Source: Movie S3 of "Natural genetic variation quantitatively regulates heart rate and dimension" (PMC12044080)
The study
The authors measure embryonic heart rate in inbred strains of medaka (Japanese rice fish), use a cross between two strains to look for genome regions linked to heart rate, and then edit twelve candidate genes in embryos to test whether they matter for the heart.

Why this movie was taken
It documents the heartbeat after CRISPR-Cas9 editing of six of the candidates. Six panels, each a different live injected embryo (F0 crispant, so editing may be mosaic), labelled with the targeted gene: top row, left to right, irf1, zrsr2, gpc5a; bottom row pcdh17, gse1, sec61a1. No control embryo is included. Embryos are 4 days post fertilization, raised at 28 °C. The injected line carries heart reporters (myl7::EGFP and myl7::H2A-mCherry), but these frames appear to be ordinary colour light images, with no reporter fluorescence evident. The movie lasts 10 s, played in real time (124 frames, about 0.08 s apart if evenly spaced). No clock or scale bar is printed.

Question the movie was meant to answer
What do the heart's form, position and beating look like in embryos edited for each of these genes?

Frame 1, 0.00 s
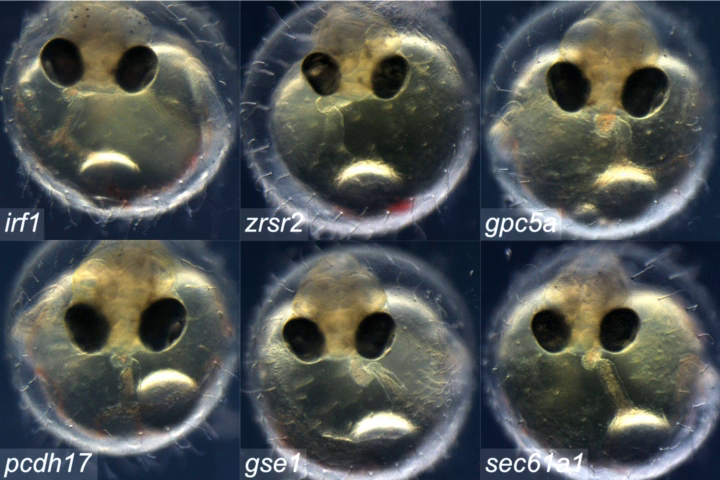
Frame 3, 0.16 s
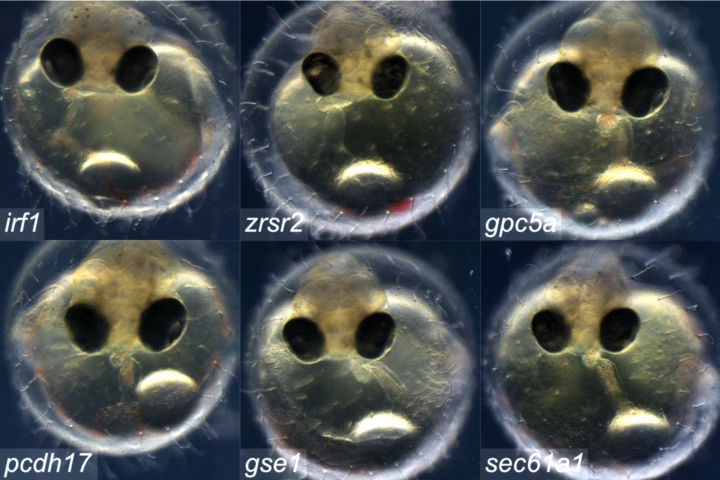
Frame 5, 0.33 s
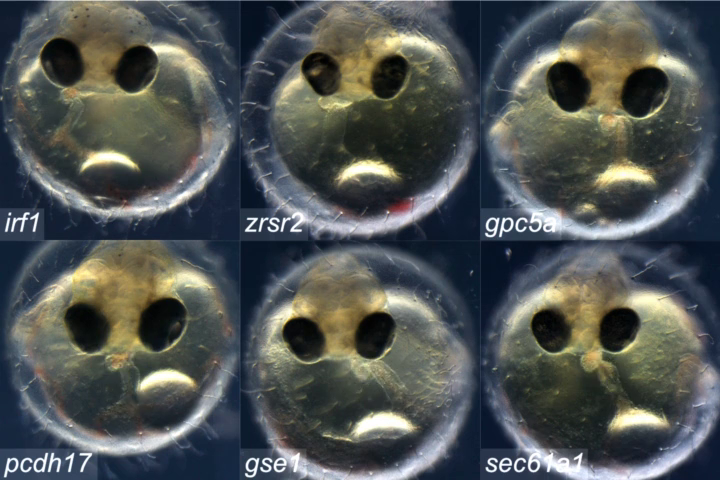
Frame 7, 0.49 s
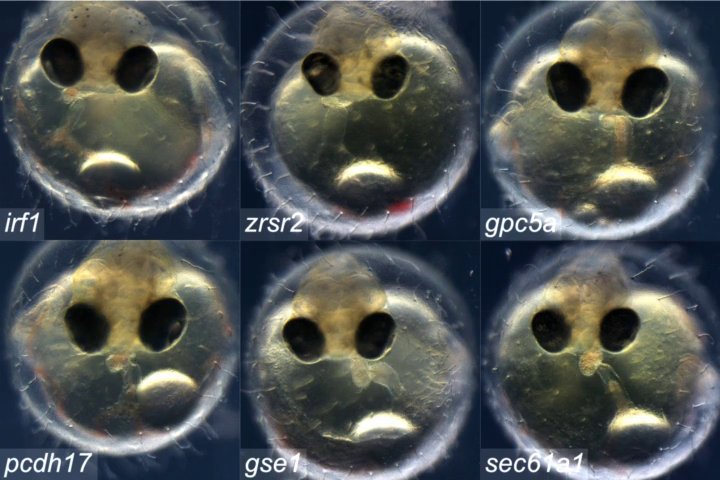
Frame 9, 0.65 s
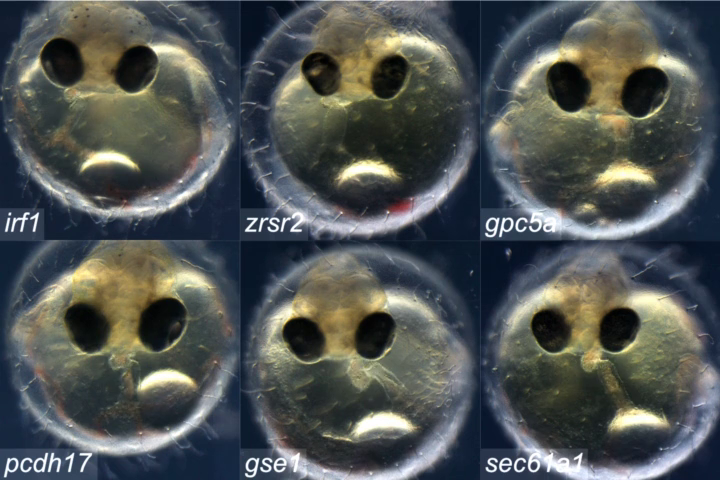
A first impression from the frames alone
The irf1 ventricle answers only every second atrial beat, throughout the movie. Frames: the atrium sends blood up its tube about 94 times per minute, but the ventricle empties fully only about 47 times (near 2.1, 3.4, 4.7, 5.9, 7.2, 8.5 and 9.76 s). The ratio never resolves or drifts. The atrial rate is close to the sec61a1 (about 91) and gse1 (about 92) rates, so an unusually fast atrium is an unlikely cause. Established knowledge: a fixed 2:1 ratio with a steady atrium is typical of second-degree atrioventricular block, from slow canal conduction or a long ventricular refractory period. Inference: editing of irf1 may be the cause, but there is one possibly mosaic embryo and no control in this movie. Mechanical alternans, with a weak beat below detection, is the main alternative.

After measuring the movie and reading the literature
Irf1-edited fish heart skips every second ventricular beat
In the one irf1-edited medaka embryo filmed, the atrium beat 16 times in 10 seconds but the ventricle emptied only 8 times, a rhythm fault the paper names for other edited genes but not for irf1; whether editing irf1 caused it is untested.

No electrical recording, second guide or stable line exists for irf1, so what follows establishes a rhythm in one embryo, not its cause.

A fish embryo's ventricle normally beats once per atrial beat. In the irf1 panel (1 of 1 embryo) blood leaves the atrial tube 16 times in 10 s at even intervals (94/min), while the ventricle empties fully 8 times (47/min), without exception. Drift is below one pixel and no frame repeats. Fig. S8 outlines the same embryo and confirms chamber identity.

After a skipped beat the ventricle holds its blood, receives the next atrial stroke and then empties. Skipped-beat emptying is 6% of normal by blood colour and 15% at the wall. One test went against a silent ventricle: the image change after skipped beats points in the contraction direction in 7 of 7 cycles, about 11% of a full contraction, and does not in the authors' rrad 2:1 embryo. It is a slow sag without recoil and matches the contraction map poorly (r = 0.32). Block remains likelier (about 80%), but weak alternate contraction is a live rival.

The measurement finds the half-rate in 3 of 4 panels labelled 2:1 in Movie S4; adprhl1 F0 gave 38 and 100/min instead. It finds none in 2 of 2 controls and 5 of 5 other crispants here. The atrium is not notably fast: 1:1 neighbours beat at 88-92/min.

The site of block is untested. On conducted beats the delay (0.30 s) and emptied time (0.40 s) differ from five 1:1 hearts by no more than a frame, so the movie shows neither slow conduction nor a long systole.

The paper describes AV block for rrad, adprhl1 and blzf1, not irf1. Its plots hold a hint: by eye, one affected irf1 crispant near 95 bpm at 28 C and two near 140 at 35 C in Fig. S6A, and one normal-looking one near 85 at 28 C in Fig. S7, each half the group rate, none among irf1 controls. The software's paper links such values to 2:1 block. But most irf1 crispants are not half-rate, none is at 21 C, and gpc5a and pcdh17 have similar points. The embryo was selected as affected, and many siblings were abnormal or dead.

Block in 2:1 form is well known in fish; the nearest result is the source paper's own rrad and adprhl1 embryos. What is left as new is an unremarked case in an irf1 crispant. Rereading Data S2 and the irf1 image series by chamber would test it.

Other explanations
(1) Mechanical alternans, a weak alternate contraction: about 17%. For: 7 of 7 blocked beats show a change of about 11% in the contraction direction, absent in labelled rrad F0. Against: blood falls only 6%, the change is a slow sag without recoil, poor spatial match; passive backflow or relaxation would also do it. (2) Imaging artefact: about 1%. Against: drift below 1 px, no duplicates, atrial tube and sibling panels lack the half-rate. (3) Atrium too fast for a normal ventricle: about 2%. Against: 93.7/min versus 92.2, 91.2 and 87.9 in 1:1 sibling panels. (4) As to cause: malformed or displaced heart, injection effect, or selection, not irf1 function: about 50%. For: heart lies under one eye, one guide, high global-defect rate, similar points in gpc5a and pcdh17. Against: one half-rate irf1 embryo was scored morphologically normal. (5) As to site: long ventricular refractoriness versus slow canal: not separable; measured delay and systole are near normal. Rate-dependence in Figs S6/S7 suits both, and the film embryo is blocked at ~94/min, a rate at which no plotted 21 C irf1 embryo is half-rate, which weakens a direct link between film and plots.

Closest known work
Nearest: PMC12044080 (source, opened): same experiment, 2:1 AV block in rrad and adprhl1 crispants and F2 mutants; what is left as new is the unremarked 2:1 rhythm in 1 of 1 filmed irf1 embryo. PMC7005164 (opened): terfenadine gives 2:1 block in medaka embryos and half-rate readings; drug, not gene. PMC3925185 (opened): zebrafish breakdance (ERG) mutants, ventricle follows every second atrial beat through prolonged repolarisation; same rhythm, different gene. PMC10445736 (opened): medaka crispant screen that scores AV block as a routine class; irf1 not among the genes in passages read. PMC7242331 (opened): PR-interval GWAS, no text match for IRF1. Title/abstract searches found no irf1 conduction report.

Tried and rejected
Longer AV delay or systole in irf1: differences within one frame. Atrial bigeminy: no alternation. Wholly silent ventricle on blocked beats: not supported, because 7 of 7 show a small change in the contraction direction; its time course and map do not settle whether it is contraction. Half-rate in other S3 embryos: absent in 5 of 5. phka2 (60.8 and 121.9/min) checked as a possible unlabelled 2:1: the raw trace shows one simple cycle, chambers not separated, not pursued. The threshold width for rrad F0 (0.99 s) reflects its low plateau and was not used. Half-rate ratios in upper atrium (0.30-2.5), eye and background ROIs are dominated by ventricle motion or lack signal and were not used as evidence.

